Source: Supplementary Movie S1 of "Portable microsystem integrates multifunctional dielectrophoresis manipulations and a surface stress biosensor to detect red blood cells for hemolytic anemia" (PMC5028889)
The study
The authors build a microfluidic chip that uses dielectrophoresis (force on a particle in a non-uniform electric field) to handle human red blood cells, coupled to a capacitance biosensor intended for diagnosing hemolytic anemia.

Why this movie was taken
It is the experimental test of the chip on a mixture of living and dead red blood cells in PBS, stained with a LIVE/DEAD kit. Green (calcein, esterase activity) marks living cells and red (ethidium homodimer, damaged membranes) dead cells, as the opening label says. Single-panel fluorescence microscopy view of the microchannel. The chip has a focusing region with an interdigitated electrode array (50 µm widths and spacing; 5 V, 4 MHz) and a sorting region with a "T" style electrode (7 V, 100 kHz) leading to two outlets. Signal phase on the electrodes can be reversed. The main channel is 300 µm wide; cells are pumped in at 0.2 µL/min. Frame interval and scale bar are not given.

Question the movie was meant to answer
How do living and dead red blood cells move through the channel over the powered electrodes, and do their paths differ?

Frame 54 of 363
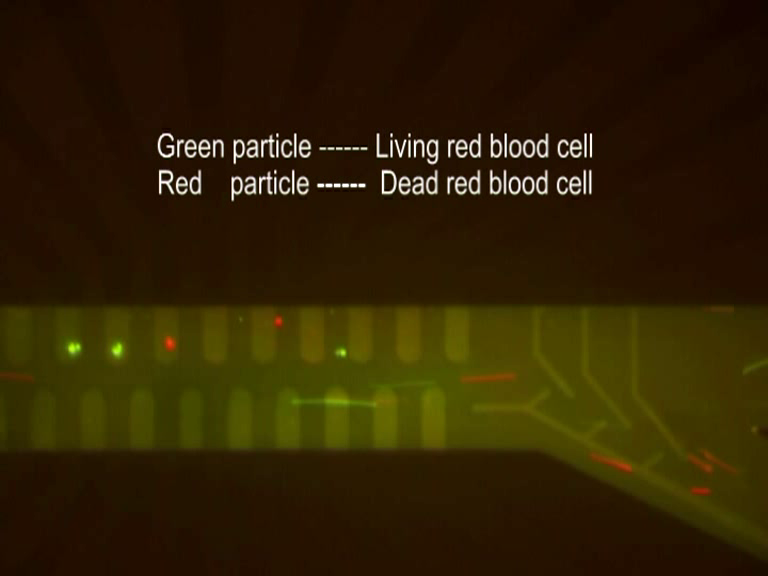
Human red blood cells, living and dead, are being carried in PBS past electrodes that should push them according to their electrical properties. A living red cell is a conductive, haemoglobin-filled cytoplasm inside a thin insulating membrane, and its esterases trap calcein. In a dead cell the membrane leaks, so ethidium homodimer enters; mature red cells lack a nucleus, so it probably binds residual RNA or other contents. At 100 kHz in salty PBS, an intact membrane should exclude current and drive the cell away from strong field, whereas a leaky cell, its interior nearer the medium, should feel less force. The test is whether focusing at 4 MHz gathers both types into one stream and the sorting electrode then separates them.

Cells are already in transit: calcein- and ethidium-labelled cells blur into streaks, drawn out by flow during the exposure. Most run between the opposing electrode tips, but the brightest living cell passes over the tips of the lower row, so focusing is not tight. A few of both types are compact spots among the electrodes along one wall, so they are slow or perhaps stuck. Beyond the array, several dead cells travel along the angled electrode toward the lower outlet, while one living cell lies farther downstream, away from them. That hints at divergence, but one frame cannot establish sorting or show that the field is on.

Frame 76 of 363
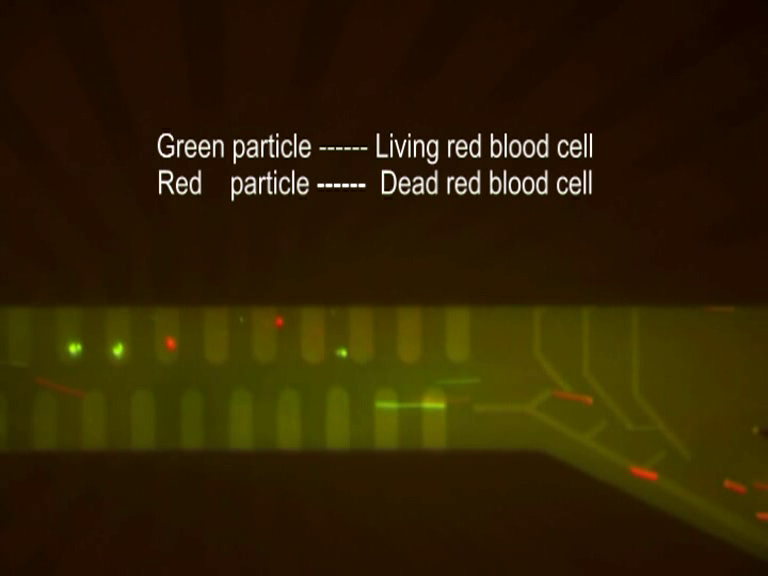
The dead cells are now being steered toward the lower outlet. One that left the array at the height of the fainter living cell appears to have entered the sorter already about 35 µm lower, while those ahead moved on along the angled electrode. Part of its path is unseen, so its identity is likely rather than certain. The traces of the dead cells ahead shorten there, so they may be travelling more slowly as the channel widens, with possible added drag near a surface.

Two living cells have reached the end of the array at nearly unchanged heights. With a faint dead-cell trace between them, they span a small part of the channel width. That fits 4 MHz focusing of both types, but without a field-off comparison it could partly be the inlet stream.

A very faint living cell runs level low in the sorter, between the second and third angled electrodes, where dead cells would be sinking. The living cell seen farther downstream has left view, so this cell and the pair about to enter give the next tests of divergence. The compact cells of both types among the electrodes have not moved, supporting adhesion or trapping.

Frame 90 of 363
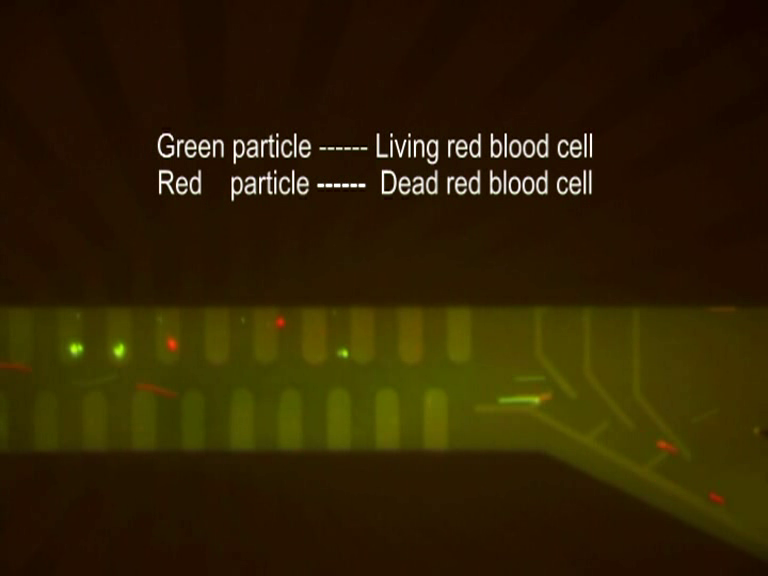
The mixed cells are only now meeting the sorting field, and the new group has not yet separated. The brighter living cell lifted slightly as it reached the electrode stem and now runs just above it, level with and directly behind a dead cell, while the fainter living cell keeps its own path farther from the stem. The lift would fit repulsion of an intact, insulating membrane, but the dead cell also passes above the stem, so it is not yet specific to living cells. Shorter traces for both types suggest the flow is slowing.

Farther on, a first divergence is clear. The very faint living cell that was level low in the sorter now climbs about 40 µm toward the upper side. The dead cell behind it passed almost the same spot, slightly higher if anything, and dropped toward the lower outlet. Their starting height there cannot explain the opposite turns, although different depths still could. Another dead cell continues down ahead.

Upstream, a dead cell dips, rises and dips again as it passes successive electrode tips. Such wavering is unexpected in smooth laminar flow, so the focusing field is probably on and acting on dead cells too. The cells among the electrodes remain stationary.

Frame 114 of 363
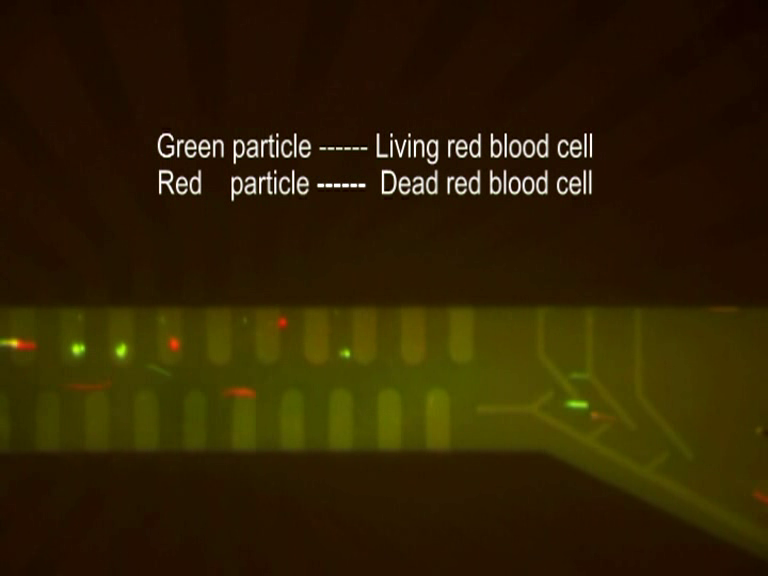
The sorter is starting to pull apart cells that entered it on the same path. The dead cell just ahead of the bright living cell was slightly higher than it on entry; now it has dropped well below, toward the lower outlet, while the bright living cell has sunk only slightly and levelled off and the fainter one has held its height. This fits stronger repulsion of intact, insulating membranes, but the dead cell is ahead, where the diverging flow may already be bending downward. The living cells must pass the same point before we can tell.

Upstream, both types keep weaving past the electrode tips, which fits focusing forces that act on both. A dead cell has entered close to the electrode row, with calcein signal directly behind, and has yet to reach the central gap.

A dead cell farther down seems to have outpaced the sorter group, so shorter traces alone were weak evidence for slowing.

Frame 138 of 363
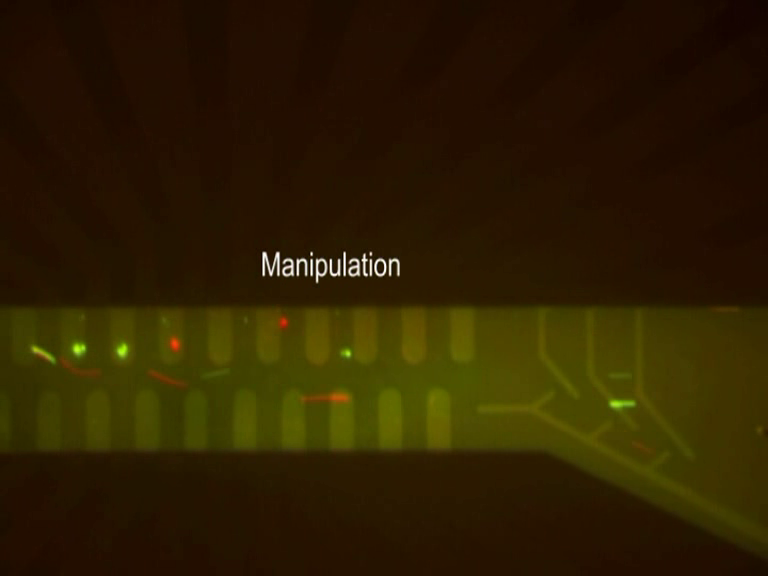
The living cells have now passed the downstream point where the dead cell was already falling, and they have not followed it. The bright living cell and its fainter companion hold their heights as they cross the angled electrodes, while the dead cell ahead sinks unevenly toward the lower outlet, advancing only about half as far as the living cells over the latest step. The earlier worry that the dead cell fell only because it was farther along is therefore weaker, especially as it entered slightly higher. The fainter living cell adds to this: an earlier dead cell probably left the array at the same height, yet had fallen about 100 µm by this point. Stronger repulsion of intact membranes at 100 kHz is the likely cause, though different depths in the channel could still put the cells in different flow.

Upstream, the dead cell that entered beside the electrode row has swung into the central gap, with the calcein-bright trace behind starting the same descent, so focusing probably moves both types alike. It is imperfect: another dead cell has drifted down over the opposite electrode tips. That cell covers roughly twice the distance of the sorter's living cells, which supports slower flow in the widening channel.

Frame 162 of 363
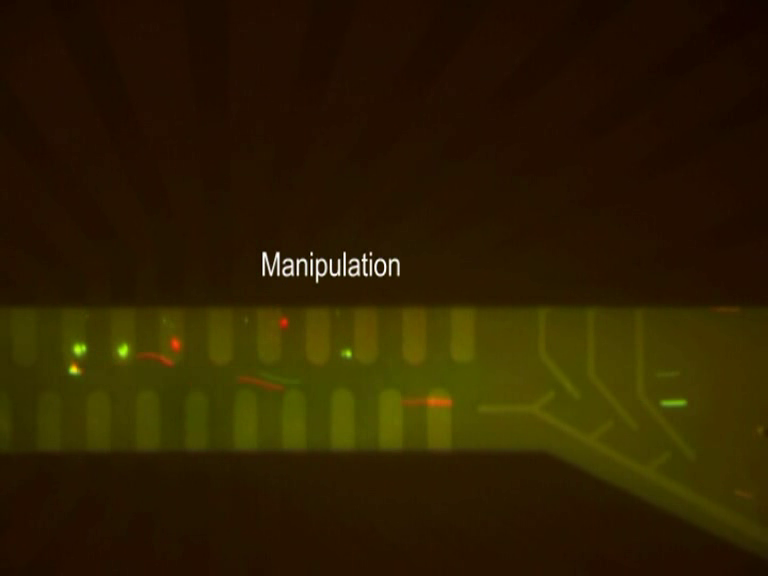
The sorter is keeping the two types apart in direction: the dead cell reaches the lower outlet side, while both living cells stay almost level. The living cells cover only about half its distance over this interval, but over the one before the dead cell got no farther than they did. It therefore seems to move in bursts rather than simply faster, perhaps held beside an angled electrode and then released. Its traces are also shorter than the steps between them, so part of its path is unseen and its speed is uncertain. A depth difference present on entry remains possible.

In the array, a dead cell has nearly caught a faint living cell, both still wavering. The calcein-bright trace has contracted to a nearly stopped spot carrying both dyes, probably a living–dead pair or a partly leaky cell, perhaps being trapped.

The lower dead cell now nears the sorter stem at almost the bright living cell's entry height, giving a fairer comparison.

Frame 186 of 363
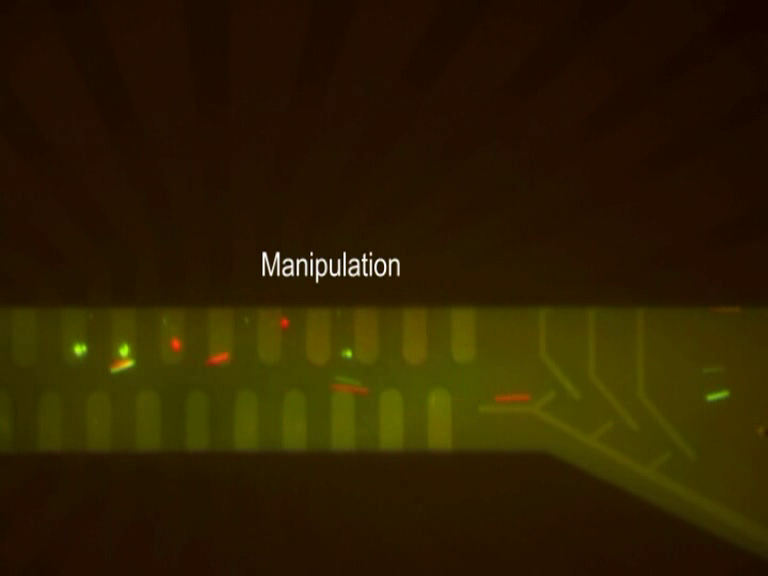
The living cells are now heading actively away from the dead-cell route: past the angled electrodes, the bright living cell climbs toward the upper outlet side and its fainter companion rises slightly. Repulsion of intact membranes, diverging flow carrying cells already above the dividing streamline, or both could cause this. The comparison dead cell has reached the stem and lifted only slightly, so its test comes at the branch.

In the array, the dead cell has drawn level with the faint living one, covering about 30% more distance. Different depths in the flow, or different lift at 4 MHz, could produce this gap, and one pair cannot show that it comes from viability.

The dual-dye spot was not trapped. It moves on as closely parallel calcein and ethidium traces, probably a living–dead pair, though one leaky cell with offset dye images remains possible. The cells among the electrodes stay fixed.

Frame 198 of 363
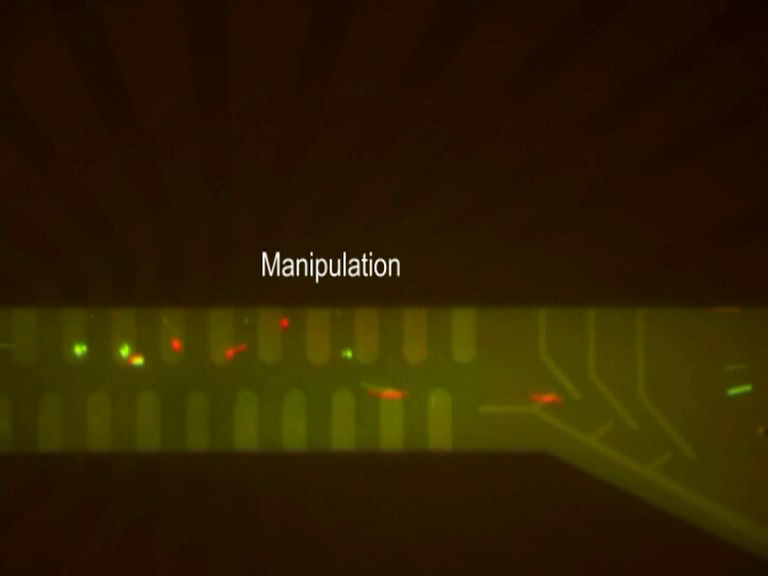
The cells' speeds now look set as much by where they travel as by whether they are alive. The dead cell nudging along the tips of the upper electrode row covers less than half the distance of the dead cell in the central gap, and its trace bends sharply upward between two electrodes. Local field forces probably cause that kink, since smooth flow alone should not. Two dead cells so different in pace show that position, and perhaps depth, matters alongside any living–dead gap.

The calcein–ethidium pair stays together, contracting again just past an electrode tip, as if the focusing field brakes both parts and then releases them. In midstream, the dead cell is now pulling ahead of the faint living one.

At the sorter branch, the comparison dead cell is still level, so its test remains undecided. The two departing living cells keep climbing, roughly a third slower than it, extending the divergence seen before.

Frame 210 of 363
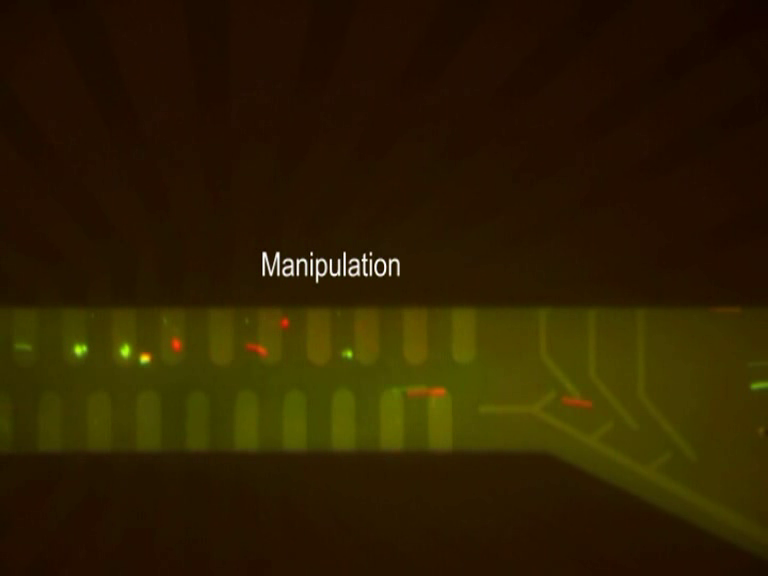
The dead comparison cell has begun its sorting test: past the electrode branch its level path now tilts slightly down toward the lower outlet side. The bright living cell also sank a little here before levelling off, so the drop could still be the diverging flow. Only a continued fall would support weaker repulsion of leaky cells.

Upstream, a living cell has entered along the upper electrode row, and it covers about the same distance as the dead cell farther along that row. Matching speeds on the same path strengthen the view that position, and probably depth, sets speed more than viability.

That dead cell, which had risen between two electrodes, now bends back down as it reaches the next tip, as if repelled by the strong field there. The calcein–ethidium pair stays compact and barely advances, so its release from the braking field is slower than I suggested. In midstream the dead cell still outpaces the faint living one.

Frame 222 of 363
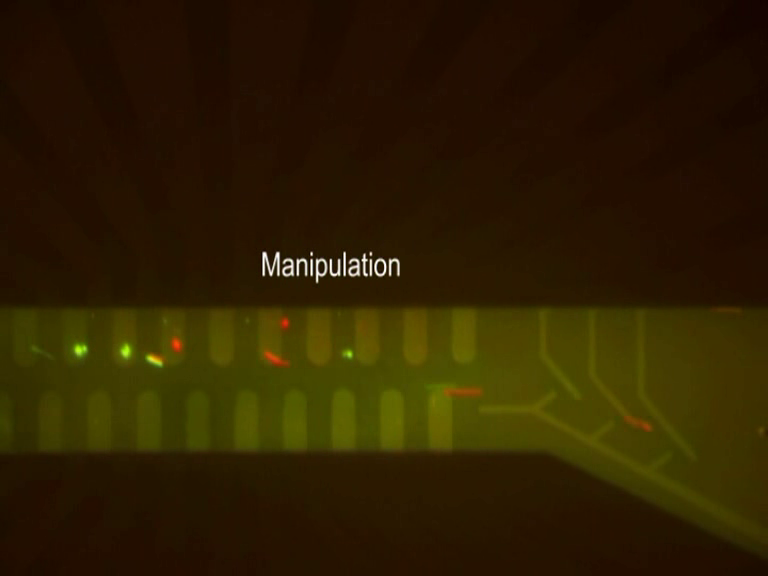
The dead comparison cell is now giving a clear sorting result: having passed the branch at nearly the bright living cell's entry height, it keeps falling toward the lower outlet, and more steeply, where the living cell levelled off. Weaker repulsion of its leaky membrane could let the downward flow carry it. But its trace bends near the tip of an angled electrode, so that electrode's field may also be steering dead cells. Depth remains uncontrolled, and its displacement exceeds its trace length, so its speed is uncertain. The living pair has left view.

Upstream, the focusing field probably still moves both types toward mid-channel. The calcein–ethidium pair advances again, drawn into a downward streak, and the dead cell on the upper row slides down past its electrode tip. The living cell behind it also turns downward.

At the array exit, the midstream dead cell leads the faint living one, which lies slightly higher; they are next to be tested.

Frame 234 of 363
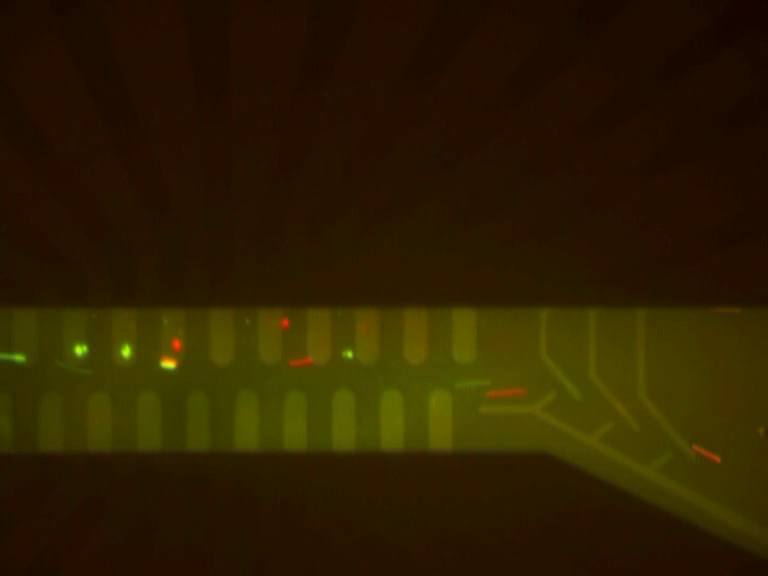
The leaky dead cell is completing its route toward the lower outlet. A dead-cell trace, almost certainly the comparison cell, now slopes down past the tip of the last angled electrode. It never levelled off as the bright living cell did, which strengthens the sorting result. Its jump is more than twice its trace length, so the path between is unseen and identity is not certain.

The next test pair is poorly matched. The dead cell lifts slightly as it reaches the sorter stem, and the faint living cell, just behind and already higher, also lifts. The stem probably repels both types, so only their behaviour past the branch can be informative.

Focusing continues to act on both types. The following living cell has dropped into the central gap, while the upper-row dead cell now rises again between tips. The calcein–ethidium pair stops sinking and runs level toward the next upper electrode tip at about its previous slow pace, so fresh braking is not yet evident. Another living cell enters behind; the fixed cells stay put.

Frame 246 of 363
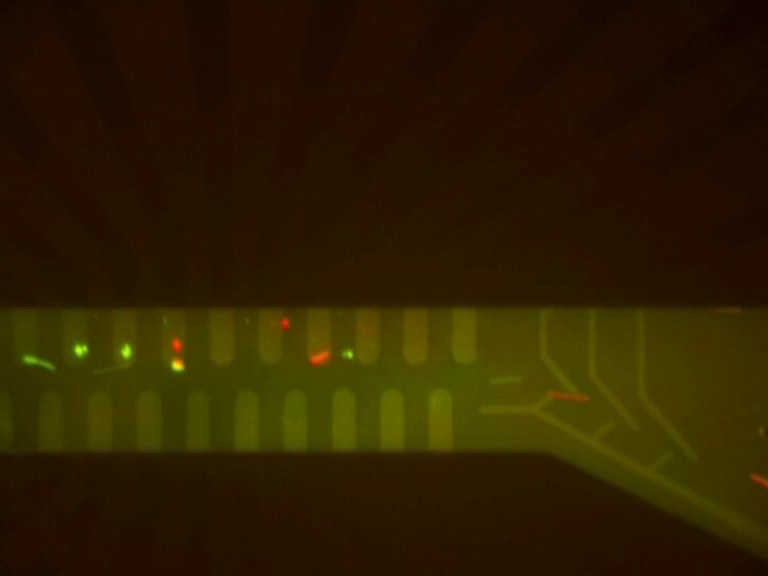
The new dead cell is starting the downward turn that the previous dead cell made here. It was rising along the stem, and past the branch its path tilts slightly toward the lower outlet. The bright living cell also dipped here, so only a continued fall would point to a leaky membrane. The faint living cell is still short of the branch, higher and rising slightly. Its trace is about three-quarters as long as the dead cell's, and the dead cell's trace begins beyond where its last one ended, so the dead cell is ahead and probably faster, though part of its path is unseen. The earlier dead cell is leaving view on the line its last trace pointed along, making its identity and lower-outlet route more secure.

In the array, the entering living cell bends down past an electrode tip while the one ahead turns back up. The upper-row dead cell climbs over an electrode's end, so simple repulsion from tips, as I suggested, is not enough; it may be lifted above the metal. The calcein–ethidium pair nearly stalls beneath a fixed dead cell, braked by the tip or perhaps attracted by that cell's induced dipole.

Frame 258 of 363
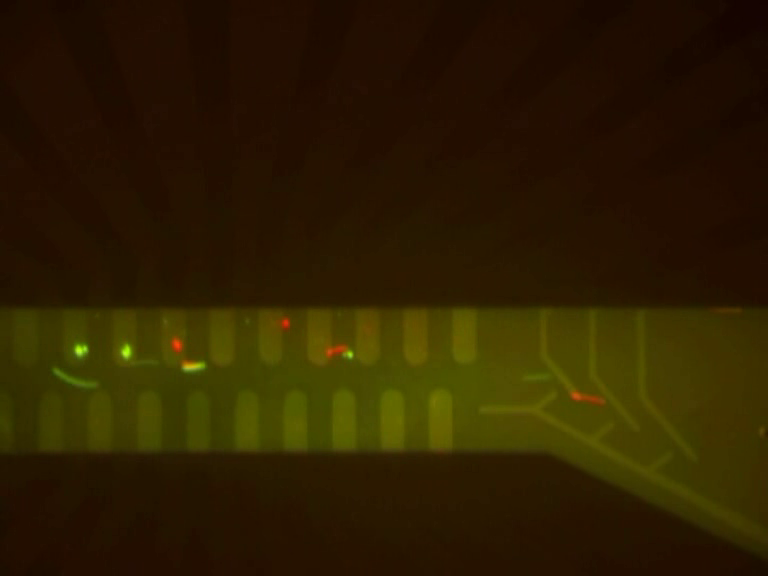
The dead cell continues its slight fall toward the lower outlet side, but it is slowed beside the tip of the first angled electrode. Its trace is brightest there and begins upstream of where the last one ended, so the cell may have been held or nudged back by the strong field at the tip. This drop is still shallow, so it does not yet distinguish leaky from intact membranes. The faint living cell reaches the branch well above it, still rising slightly. It advances at least as far as the dead cell this time, though over this interval and the last together the dead cell has covered about a quarter more.

In the array, the leading living cell slows along the upper tips while the follower speeds up as it curves into the central gap, again tying speed to position. The calcein–ethidium pair slides away from the fixed dead cell together, so any attraction to that cell was weak. The upper-row dead cell arches between electrodes to meet a fixed living cell; contact or dipole attraction is possible, but capture is not shown.

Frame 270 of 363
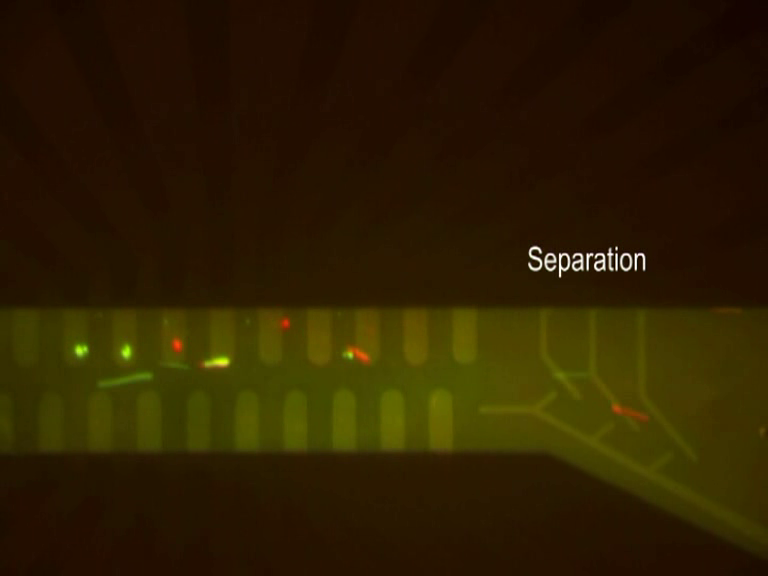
The sorter is widening the gap between the unmatched living and dead cells, the point the authors now label "Separation". The dead cell falls more steeply toward the lower outlet, completing the continued descent that its first dip could not establish. The faint living cell has stopped rising and runs level across the first angled electrode, where the dead cell was already sinking. This repeats the bright living cell's levelling and fits stronger repulsion of intact membranes at 100 kHz. This living cell entered higher than its dead partner, but the first dead cell probably left the array just as high and still fell, so entry height alone is an unlikely cause.

The dead trace is brightest where it meets the second angled electrode, as at the first, suggesting repeated braking, though metal beneath could also reflect its light.

In the array, the upper-row dead cell slides past the fixed living cell and down, so it was not captured. The calcein–ethidium pair advances together, and its ethidium part, which had ridden above the calcein, now lies below it, so two attached cells have probably rolled over. The following living cell swings upward in the central gap, covering about twice the distance of the slower one near the tips.

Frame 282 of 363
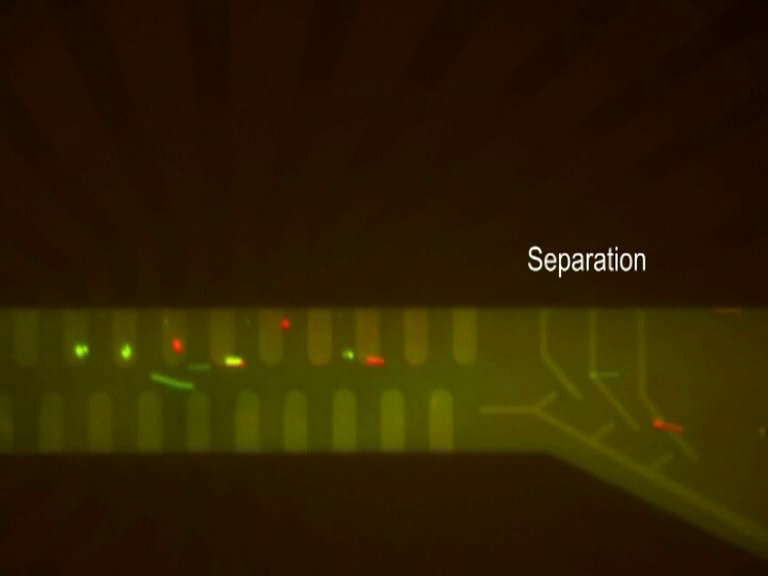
The sorter keeps the two cell types on diverging routes, although their speeds have nearly converged. The faint living cell stays level as it crosses the bend of the second angled electrode, while the dead cell keeps sinking across the third, a little less steeply. They now cover similar distances, so the sorting shows mainly in direction. Stronger repulsion of the intact membrane remains the likely cause, with unknown depth the main confounder. Both traces are brightest where they meet metal, so this may be braking or reflection and is not specific to dead cells.

In the array, the ethidium part of the calcein–ethidium pair stays beneath but has switched from trailing to leading. Coming after its roll from above to below, this is hard to explain by a fixed dye offset and favours two attached cells turning in shear or field. The upper-row dead cell levels off and slows at an electrode tip. The living cell in the central gap dips again and catches its slower neighbour near the tips, further tying speed to position.

